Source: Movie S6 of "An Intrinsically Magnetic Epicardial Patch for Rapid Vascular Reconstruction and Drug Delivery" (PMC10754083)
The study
The authors 3D-print a two-layer magnetic patch (MagPatch) for the surface of the infarcted heart. One layer is the elastomer PGS mixed with magnetic NdFeB; the other is PGS-PCL, meant to shield the field. Primary endothelial cells (ECs) are labelled by taking up superparamagnetic iron oxide particles (ECs-SPION) and seeded on the patch; the work is aimed at a rat infarction model.

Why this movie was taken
It belongs to the in vitro tests of cell seeding, in which the force between the patch and a single cell is measured with a micropipette. The supplement's title names ECs-SPION; no unlabelled comparison is mentioned for this movie. Single panel, apparently transmitted light, with no fluorescent marker. Printed labels name the MagPatch (black area, left) and the micropipette (entering from the right). The species of the ECs, frame interval, scale and pipette pressure are not given in the text available, and no clock or scale bar is visible in the first and last frames.

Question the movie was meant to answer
How does a single cell at the patch edge respond to the micropipette, and how strongly is it held there?

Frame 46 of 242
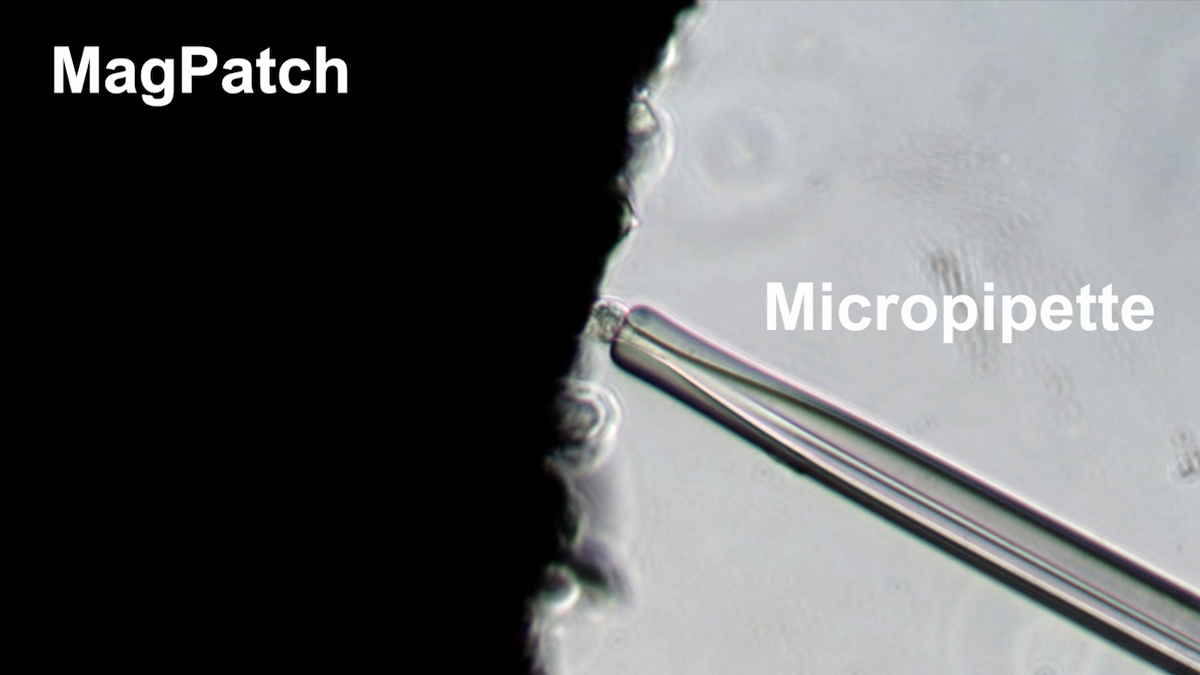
A single endothelial cell sits between two competing holds: the magnetic patch it was seeded on and the micropipette now at its free side. Endothelial cells take up iron oxide particles mainly by endocytosis and store them in vesicles, so the field gradient near the NdFeB would pull on the particles and, through the vesicles and cytoskeleton, on the whole cell. Endothelial cells also grip surfaces with integrins, which recruit actin-linked adhesions as the cell spreads. The pipette probably applies suction, testing whether the cell's membrane and actin cortex deform, and whether its hold on the patch gives way.

At this moment the cell is still at the patch edge, compact, roughly round and granular, with the pipette mouth against or very near it. No long tongue of cell is evident inside the glass, so aspiration has either not begun or is still slight. The rounded shape suggests little spreading, and so perhaps few mature adhesions, although the opaque patch could hide a spread base. Other rounded bodies along the edge may be neighbouring cells or irregular polymer. The granules cannot be identified as iron-loaded vesicles by transmitted light alone, and this view cannot separate magnetic pull from ordinary adhesion.

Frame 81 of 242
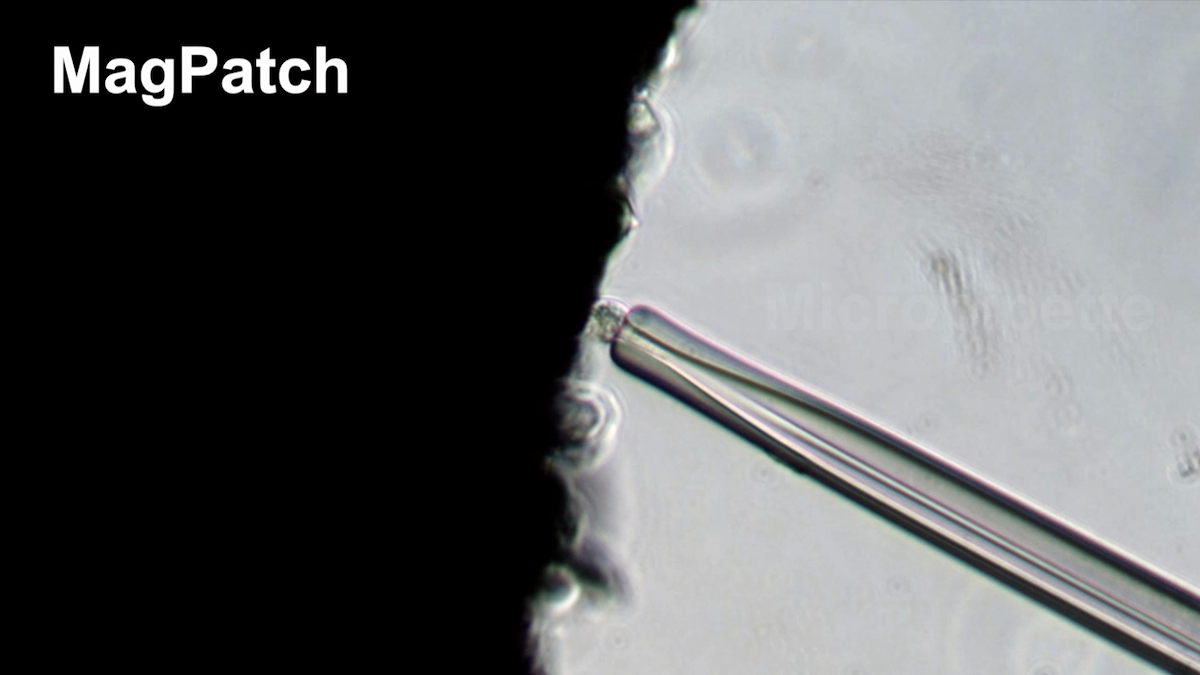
The endothelial cell gives no new information here, because this stretch is a single picture held while the pipette's label fades: cell, pipette and even the drifting body in the medium are frozen together. A living cell's granules and the loose material around it would be expected to flicker at least slightly.

The cell's lack of motion therefore says nothing about how stiff its cortex is, how well it grips the patch, or whether suction is on. The round, granular cell at the patch edge, with the pipette at its free side and no tongue of cytoplasm inside the glass, is the starting state only. In live footage, a bulge into the mouth or a stretch on the patch side would be the first sign of real loading.

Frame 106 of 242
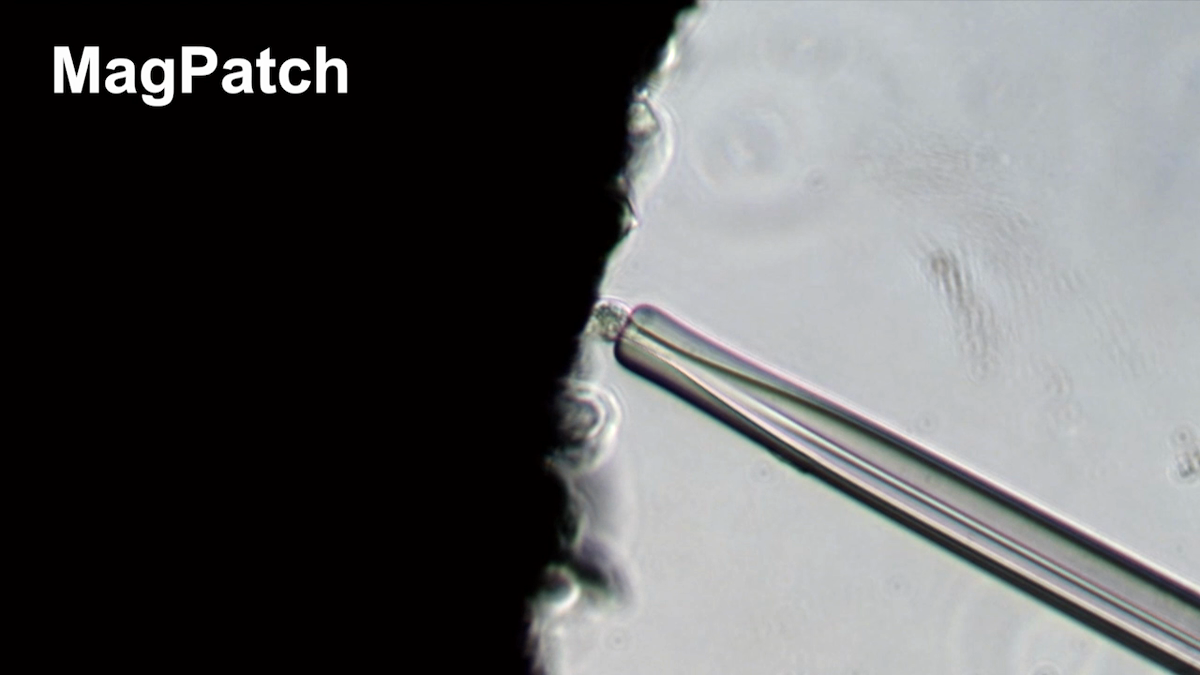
The endothelial cell is being tapped, not pulled: as live footage begins, the pipette mouth rocks in and out several times by about a fifth of the cell's width, and the cell answers only the inward strokes. At each advance its granules shift toward the patch by about a twentieth of the cell's width and its free side flattens, and they return when the mouth eases off. At the widest retreat the free side is left rounder and more exposed, and the granules do not move outward with the glass.

This is how a soft, elastic cortex would behave when pressed against a support that does not give way. The lack of following on the outward strokes suggests that neither suction nor sticking couples the membrane firmly to the mouth yet. No tongue of cytoplasm enters the lumen, so the hold on the patch is pressed but not tested in tension. Magnetic attraction and integrin adhesion would both look like this.

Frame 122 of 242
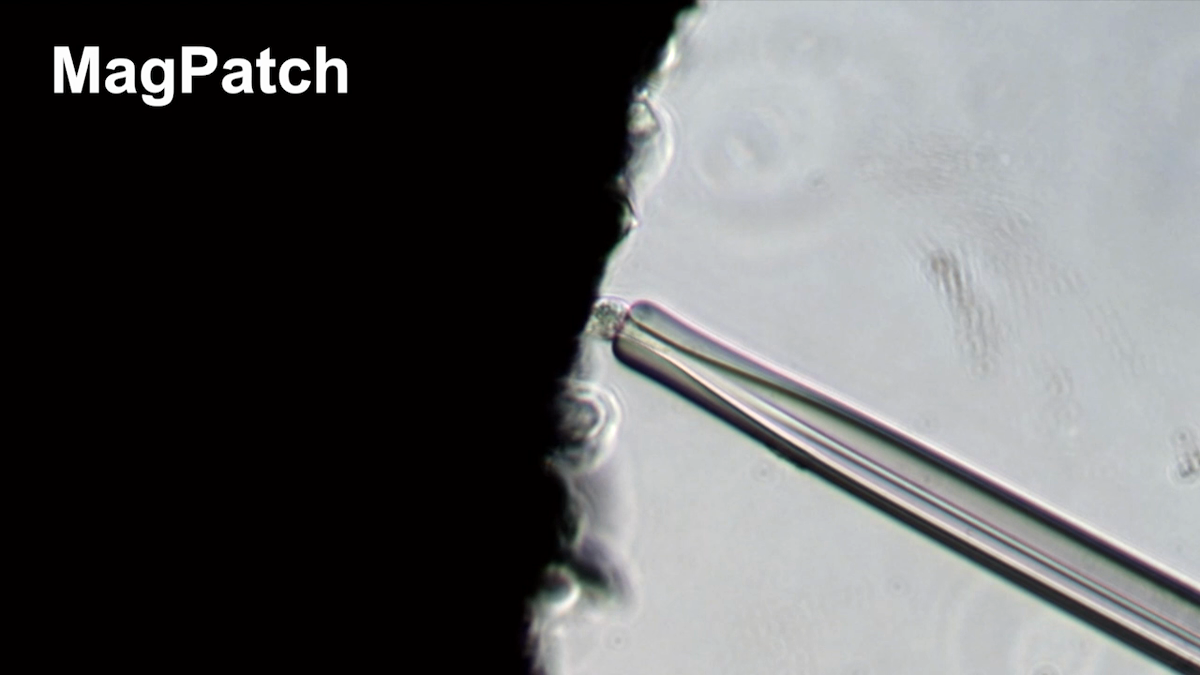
The endothelial cell is pressed against the patch and springs back. After a small outward drift, the pipette mouth jumps inward by about an eighth of the cell's width and stays there briefly. The granules on the free side move toward the patch by somewhat less than a tenth of the cell's width, while the base moves far less, so the cell body shortens between glass and patch. When the mouth eases off a few frames later, most of this compression is recovered.

The quick recovery fits an elastic actin cortex around fluid cytoplasm, with the base supported by the patch. No tongue of cytoplasm enters the lumen, although a sealed cell under strong suction would be expected to bulge inward, so suction is probably absent, weak or poorly sealed. The load is compression, so the hold against pulling, magnetic or integrin-based, remains untested.

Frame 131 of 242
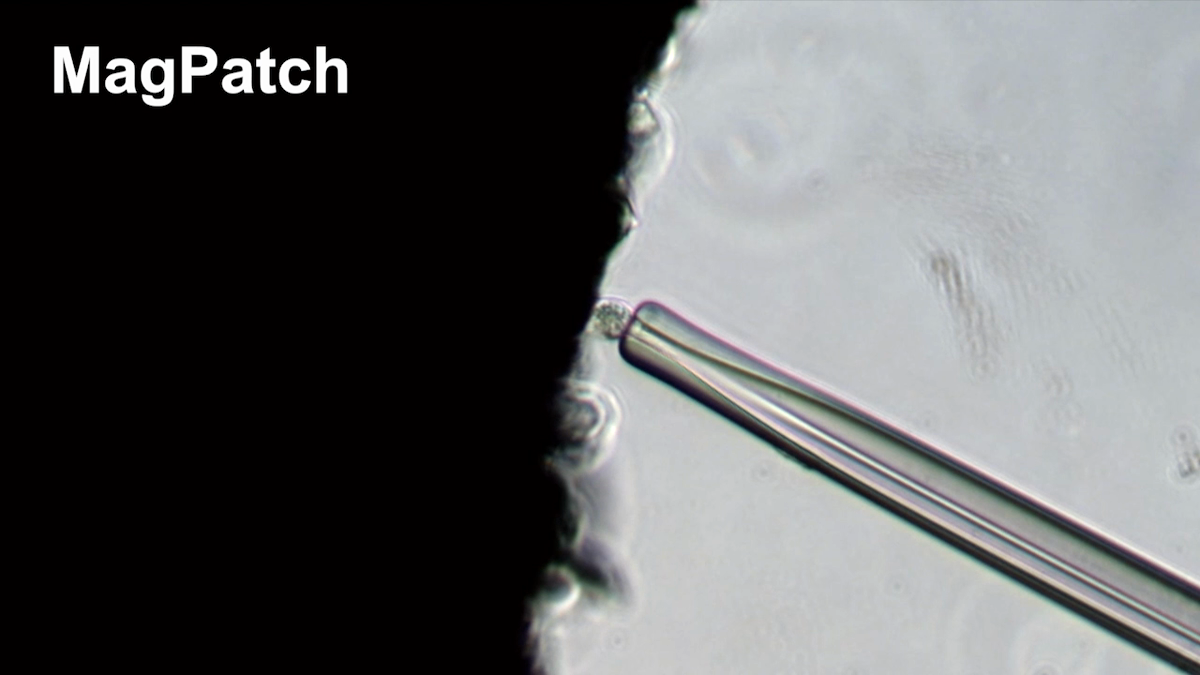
The endothelial cell may be taking its first slight pull, but its hold on the patch does not give way. Late in this interval the pipette mouth backs off by roughly a sixth of the cell's width, and the cell's free side stays against or very near the glass instead of being left behind. The cell body also seems to sit very slightly farther out from the patch, its outline a little clearer. If real, this would mean the membrane sticks to the glass or is held by weak suction, while the cortex and the attachment at the base take up slack.

No tongue of cytoplasm enters the lumen and no neck forms at the patch side, so any tension is small. The pipette's shading changes while the patch edge does not, so the glass probably also shifted in height, which could mimic part of this movement. The step is still close to the earlier back-and-forth drift; continued withdrawal with the cell following or stretching would confirm loading.

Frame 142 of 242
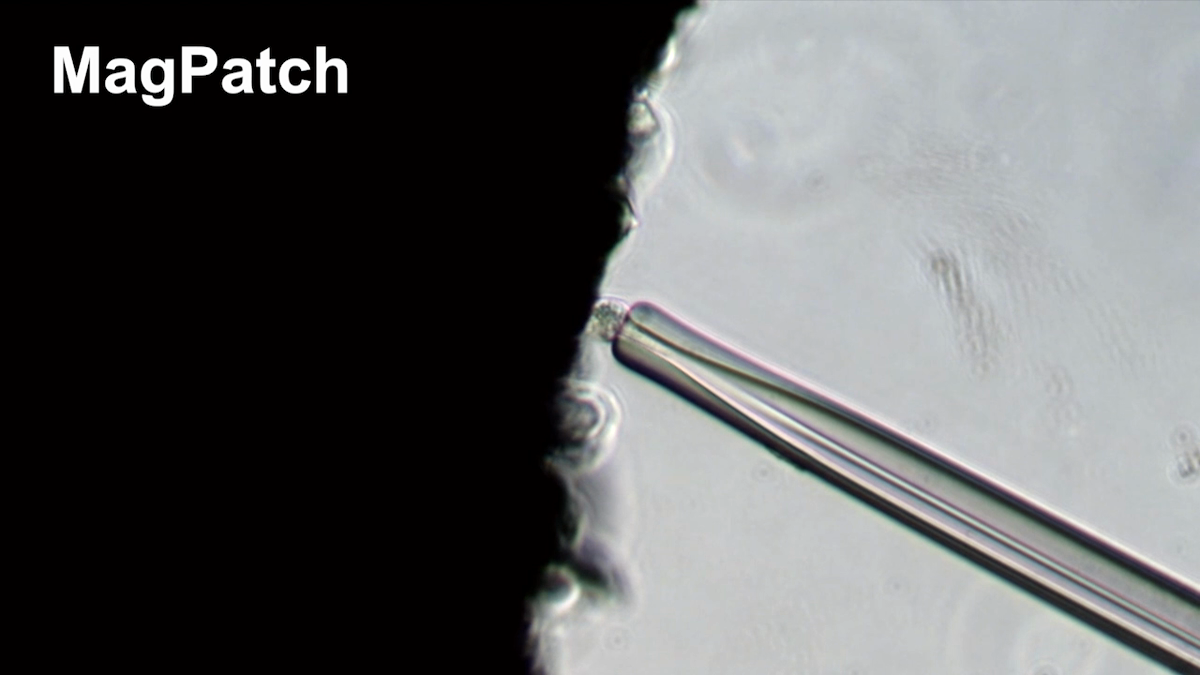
The endothelial cell slips from the glass and recoils, so the slight pull just seen was probably real but weakly held. The pipette mouth goes on retreating by about another eighth of the cell's width. Instead of following farther, the granules and free side move back toward the patch by about a twentieth of the cell's width, and the free end becomes round and largely uncovered. Movement toward the patch while the glass moves away cannot come from pushing. It fits stored tension in cortex and membrane being released, with a magnetic pull possibly adding to it.

The mouth then advances by nearly a third of the cell's width. As it closes on the cell, the body shifts slightly outward to meet it, as weak suction or sticking could produce, and is then pressed back toward the patch. Shading by the glass rim makes this small outward shift less certain. The base moves least throughout, so the patch hold has outlasted a light grip at the mouth, but neither its strength nor its magnetic share can be read from this.

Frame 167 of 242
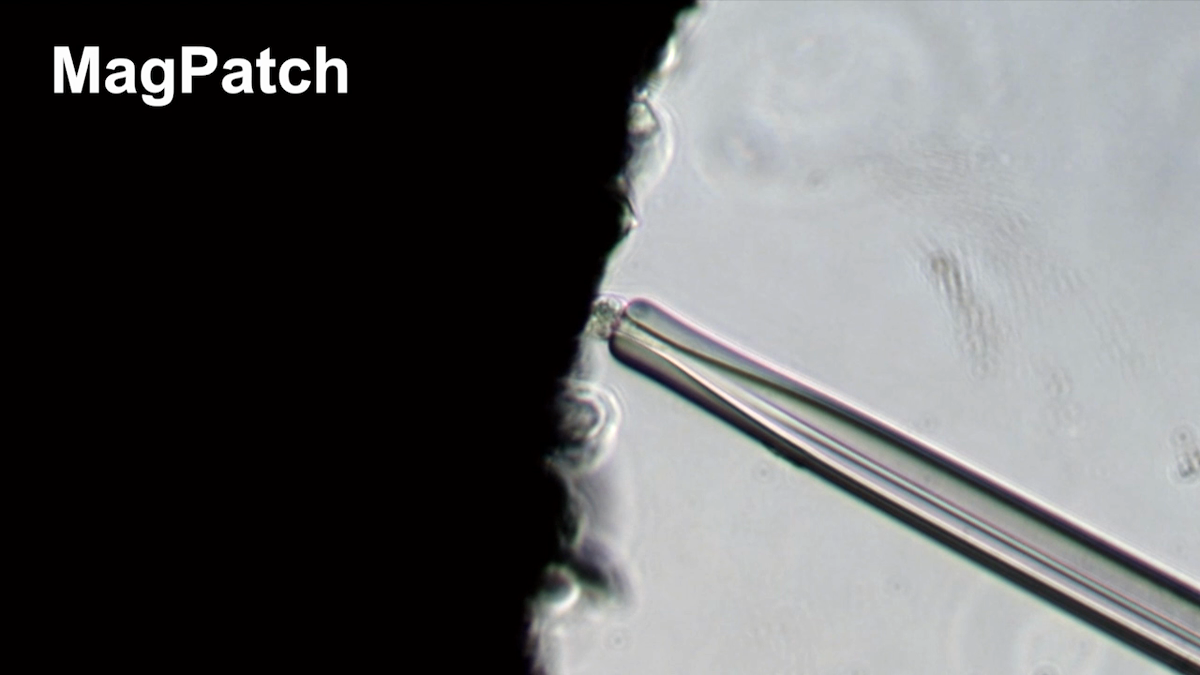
The endothelial cell is stretched a little and then pressed, and its base stays in place through both. The pipette mouth first retreats by about a sixth of the cell's width, and the free side and granules follow for roughly half that distance while the material at the patch edge hardly moves. The mouth then advances by about a fifth of the cell's width and the free side is driven back toward the patch, where it stays at the end.

Unequal movement of the two sides means that the cell body is straining between glass and patch. Recovery from the earlier pressing explains the first part of the outward movement; weak suction or sticking at the mouth probably explains the rest. An elastic cortex anchored at the base would behave this way. The strain is small and no tongue of cytoplasm or neck at the patch side is visible, so neither a magnetic nor an integrin-based hold is yet near its limit.

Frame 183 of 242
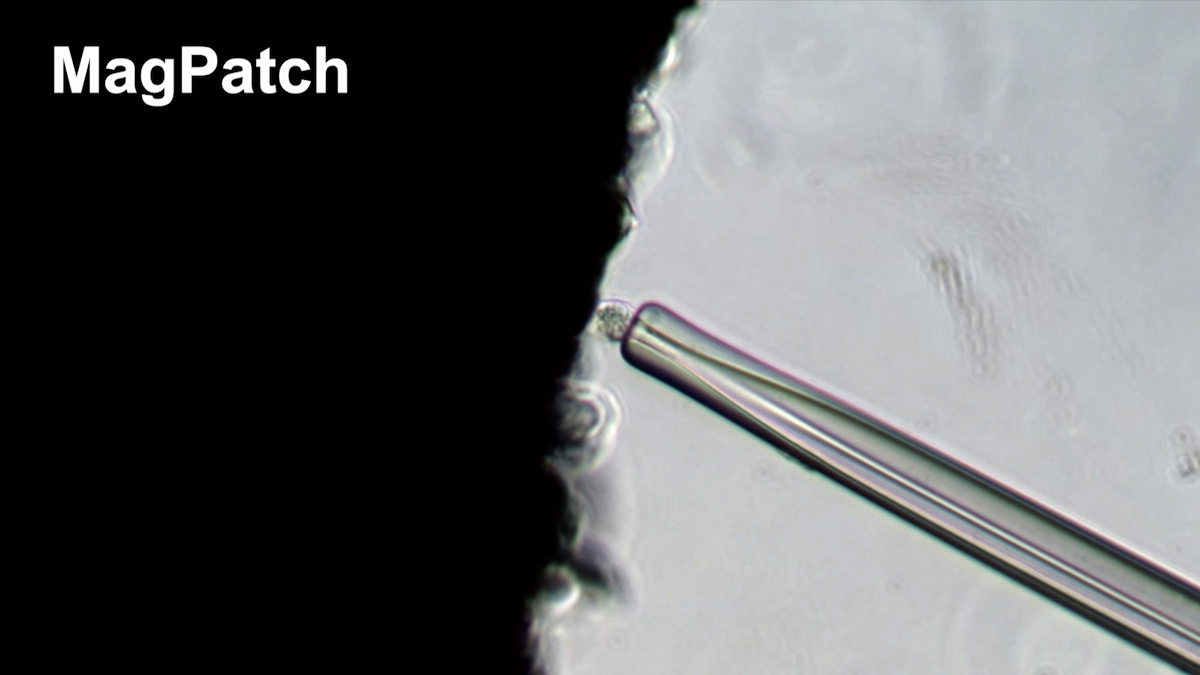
The endothelial cell follows the pipette outward beyond its resting position, so its free side is now coupled to the glass. The mouth first retreats by about a fifth of the cell's width and the free side follows more than halfway while the base stays put. The mouth then eases in again, and next backs off in one quick step followed by a slow creep, in all about a third of the cell's width from start to end. More of the granular body emerges from the edge, and no clear gap opens at the glass.

Elastic rebound from pressing could account for the first part of this movement, but not for the cell passing the place it held when unpressed. Weak suction or membrane sticking to the glass is therefore probably drawing it out. The patch side now moves outward too, though less than the free side, so the attachment is taking up slack as the cortex stretches. A change in pipette height makes contact harder to judge.

The cell still meets the patch, without a visible neck or a clear tongue in the lumen. Its hold has not failed, but magnetic pull and integrin adhesion remain indistinguishable.

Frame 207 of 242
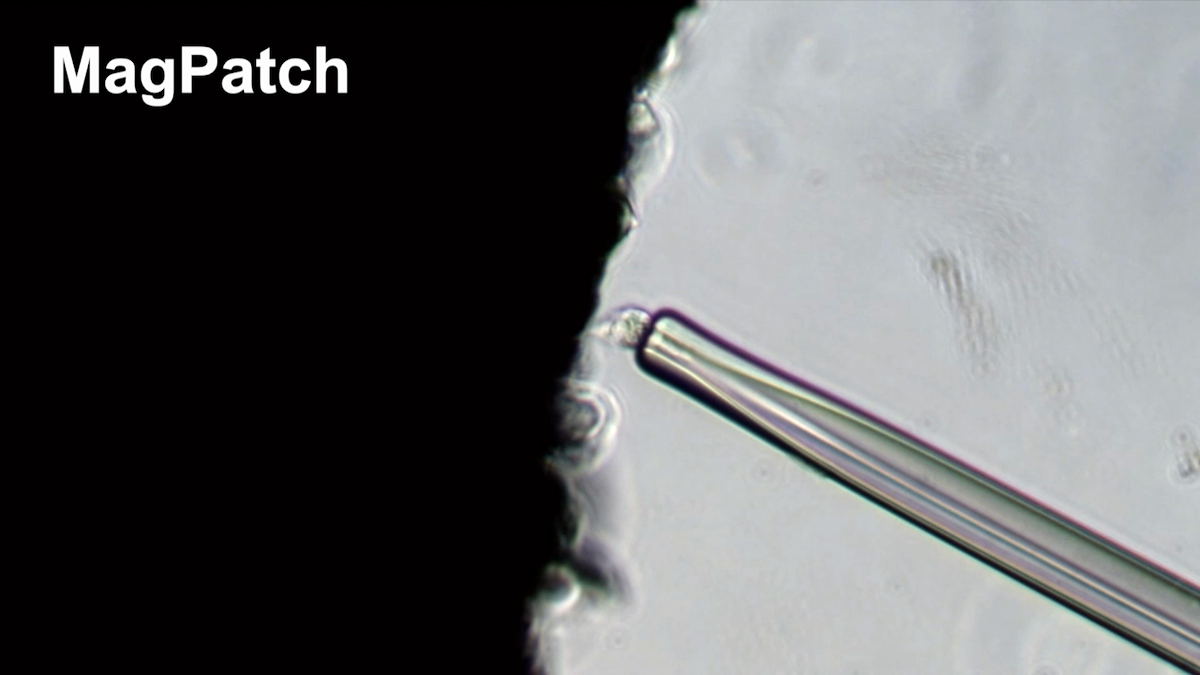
The endothelial cell is now being drawn off the patch while part of it still holds on, so its attachment is under clear load. The pipette backs off by about half a cell's width, in small steps, a pause and then a larger last movement. The granular body travels with it nearly one for one, confirming the coupling. Simple elastic rebound now looks unlikely, because the cell does not just round up: its patch side narrows into a pale taper that still seems to reach the edge.

Suction or sticking at the mouth probably pulls the cortex outward while remaining adhesions pin membrane and cytoplasm at the base. Such a localized taper suggests adhesive contacts, since magnetic force would act mainly through iron-loaded vesicles inside the cell, but magnetic pull could still add to the resistance. The pipette's height also changes at the last step, which may exaggerate the taper. No clear tongue enters the lumen, and full detachment is not visible.

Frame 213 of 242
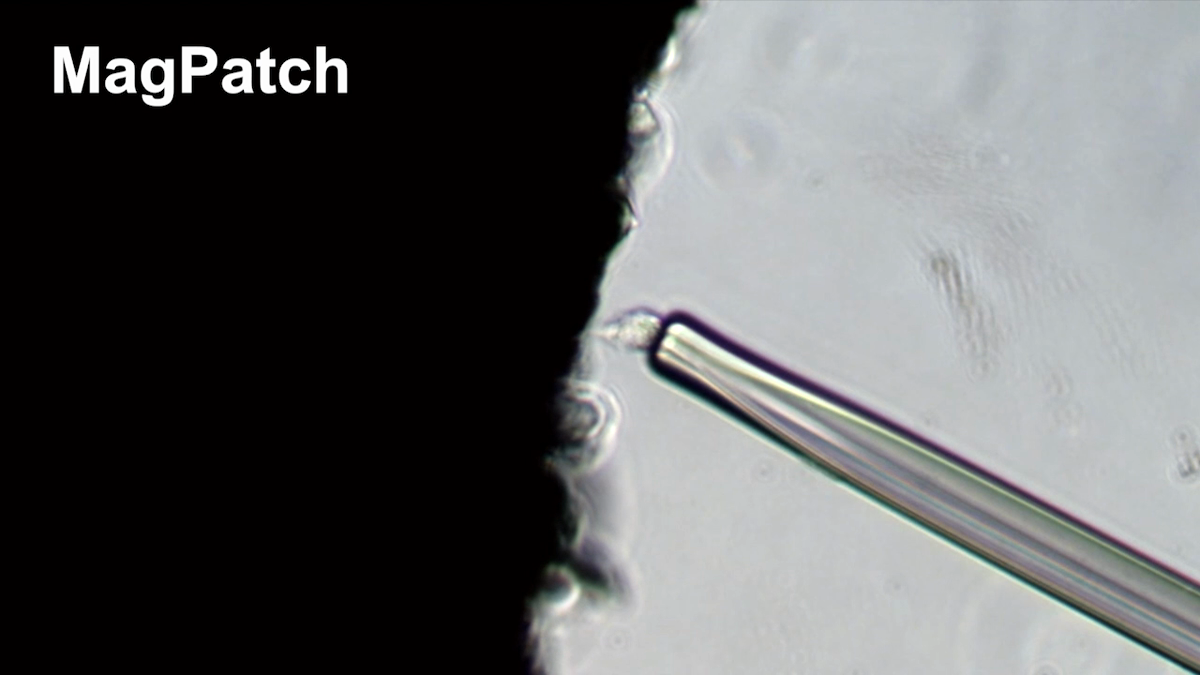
The endothelial cell is being stretched between its two holds, and neither has let go. The pipette hesitates, then backs off by about a third of the cell's width over the last few frames. The granular body goes with it and becomes longer and slimmer, while the pale taper behind it lengthens by roughly a third, grows fainter near the edge and still seems to reach the patch. The lengthening of the cell supports real tension in its cortex, not just a cell carried along, although the glass again changes height and could exaggerate the shape.

The actin cortex and membrane are probably deforming while a small anchored region resists, with the far end held by suction or sticking. The persistent taper again favours a localized adhesive contact, perhaps with a drawn-out membrane tether; magnetic pull on iron-loaded vesicles could add resistance but cannot be separated here. No clear tongue enters the lumen, so the bond at the mouth remains undefined.

